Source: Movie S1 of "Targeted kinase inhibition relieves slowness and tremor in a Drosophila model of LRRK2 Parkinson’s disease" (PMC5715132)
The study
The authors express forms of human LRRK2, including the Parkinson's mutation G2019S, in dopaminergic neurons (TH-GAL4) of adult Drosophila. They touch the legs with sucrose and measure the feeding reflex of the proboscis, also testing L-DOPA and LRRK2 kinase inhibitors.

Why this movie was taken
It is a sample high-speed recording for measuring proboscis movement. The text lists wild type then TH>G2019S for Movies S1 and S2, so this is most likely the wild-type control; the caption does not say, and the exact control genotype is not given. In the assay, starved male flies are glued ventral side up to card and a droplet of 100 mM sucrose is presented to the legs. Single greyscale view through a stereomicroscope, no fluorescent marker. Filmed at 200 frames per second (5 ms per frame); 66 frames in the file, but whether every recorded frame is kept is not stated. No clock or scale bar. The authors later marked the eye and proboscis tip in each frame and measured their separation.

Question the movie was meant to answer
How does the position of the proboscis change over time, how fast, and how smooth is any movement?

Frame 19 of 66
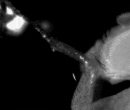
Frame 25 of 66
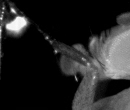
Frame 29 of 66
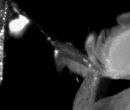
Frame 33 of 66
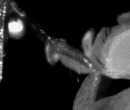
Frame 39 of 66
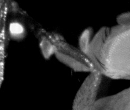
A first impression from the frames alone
Possible catch and release: the proboscis loads against the leg, then breaks free as the tarsus leaves the liquid. Seen: as the tip slows (about frames 26-30), a bright point at the corner where the labellum meets the tibia end grows from a small dot to a large spot. Over the same frames the droplet's glare is drawn into a beak pointing at the tarsus. By frame 32 three things have changed together: the bright point is gone, the beak is gone, and the labellum has jumped past the tibia as a broad pad. The thin tarsal thread is now faint, doubled and blurred. Inference: the labellum or its bristles snagged on the tibia end, muscle force built up, and the leg yielded and pulled the tarsus out of the liquid. The second surge would then be mechanical release rather than a second motor command. This matters because it would put leg contact into any measure of speed or smoothness, and because the reflex would end its own leg taste input by knocking the leg off the food. The alternative is stepwise recruitment of rostrum, haustellum and labellum, with the leg displaced incidentally.

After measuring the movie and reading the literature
Fly's proboscis may briefly catch on its leg
In one fly's single reach, the proboscis tip slowed for about 25 ms where it overlapped the end of the foreleg, then jumped forward in one 5 ms frame just as the leg stepped back and the sugar drop's glare lost its point, which fits, but does not prove, a brief mechanical snag.

What could not be tested comes first. One camera view cannot show that proboscis and leg touch, no force is measured, and there is one event in one fly. The one leg-clear comparison, Movie S2, went partly against the idea: its tip also stalls and surges, with single-frame steps of about 4-6 px, although noisy, while no leg touches it.

The fly touches sugar with a foreleg and reaches its proboscis across that leg. The first reader proposed that the tip caught on the leg, loaded up, and broke free as the leg left the droplet.

The events in the pixels are real. The leading edge moves at about 4 px per frame, drops to 1.0-1.6 at frames 26-30, recovers to 2.2 at 31, jumps 4.9 px into 32, then slows. The jump holds at three thresholds and on lines clear of the tibial spur, and the authors' own marks show it, although they contain larger steps earlier. The bright spot and the droplet's beak both collapse in that frame.

The leg adds the best evidence. It moves bodyward until frame 28, halts, creeps slightly back, then four points step bodyward by about 0.6 px in the same frame as the tip jump. Of the leg steps in frames 7-61 this is the most isolated, 0.59 px above its neighbours against 0.32 for the next. It is not unusually large: the leg moves as fast in smooth runs at other times.

Other measurements trim the story. Most leg withdrawal came mostly before the tip met the spur. The tip sped up, and the head shifted slightly, one frame before the leg stepped. A similar bright spot returns later on the tip, away from the spur. The droplet was drawing back a little, so a breaking liquid bridge could explain the leg and droplet part alone. Nothing shows that the reflex ended its own taste input.

The chief rival is the known serial extension of rostrum, haustellum and labella (PMC5315463, opened). It covers the stall and surge but not the shared timing with leg and droplet. I put a brief mechanical hold at about 0.45, the serial programme alone at 0.35.

Figs. 1, 2 and 4 and the passages read do not report leg contact. What is new is only this one coincidence. Its possible use is practical: contact could put a plateau and jump into a trace scored for smoothness, but how often is unknown, and nothing here bears on the genotype difference.

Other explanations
1. Stepwise motor programme, labella extension as second stage (0.35). For: published sequence of rostrum, haustellum, labella extension, labella spreading (PMC5315463); labellum becomes a broad pad at 32; speed-up and head shift precede the leg step; S2 stalls at about frames 41-45 and surges at 46-54 with the leg clear. Against: it does not by itself give the same-frame leg step and beak loss. S2's large steps alternate with small or negative ones and vary with threshold, so they are a noisy control.
2. Liquid bridge broken by leg flexion and the droplet drawing back (applicator edge 2.7 to 2.4 px, frames 29-32), with the tip surge coincidental (0.16). For: leg creep toward the droplet, then bodyward recoil, fits a tether letting go. Against: does not explain the tip step in that frame. It could account for the leg and droplet part of the main reading.
3. Outline artefact or dropped frame (0.04). For: 130x110 px movie, spur merging at frame 26. Against: lines clear of the spur, three thresholds and the authors' marks agree; eye and applicator are smooth.

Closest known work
Nearest opened: PMC5315463 (Schwarz 2017; passages). Same: sucrose on forelegs gives serial rostrum, haustellum, labella extension and spreading, so pauses between stages are expected; anatomical constraint is offered for altered timing and sensory feedback not ruled out. Differs: 25 or 50 frames/s; no leg-tip collision in the passages read.
PMC7316511 (McKellar 2020; opened at passages). Same: proboscis reaching to a droplet offered to the legs, joints restrained by glue, possible biomechanical coupling. Differs: no leg obstruction in the passages read.
PMC9882754 (not opened; abstract opening only): labellar displacement sensors feeding the proboscis motor circuit.
What is left as new: only the coincidence, in one reach, of a tip jump with a foreleg step and a droplet change within 5 ms. A staged extension is already known. Six searches returned no report of leg-proboscis catching.

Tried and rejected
First green/red segmentation of S3/S4 failed; redone by colour difference; S4 frame 132 gave no mark. Template tracking of knee and tibia end was poor before about frame 20 and after 42; replaced by bead centroids, where the free bristle was lost after frame 41. A farthest-pixel tip measure locked onto the leg before frame 29. My impression from a kymograph that only the upper corner stalled was rejected: the whole edge slows and jumps. The tarsal thread was too faint to measure. I expected S2 to lack large one-frame tip steps; it did not, so the probability was lowered.

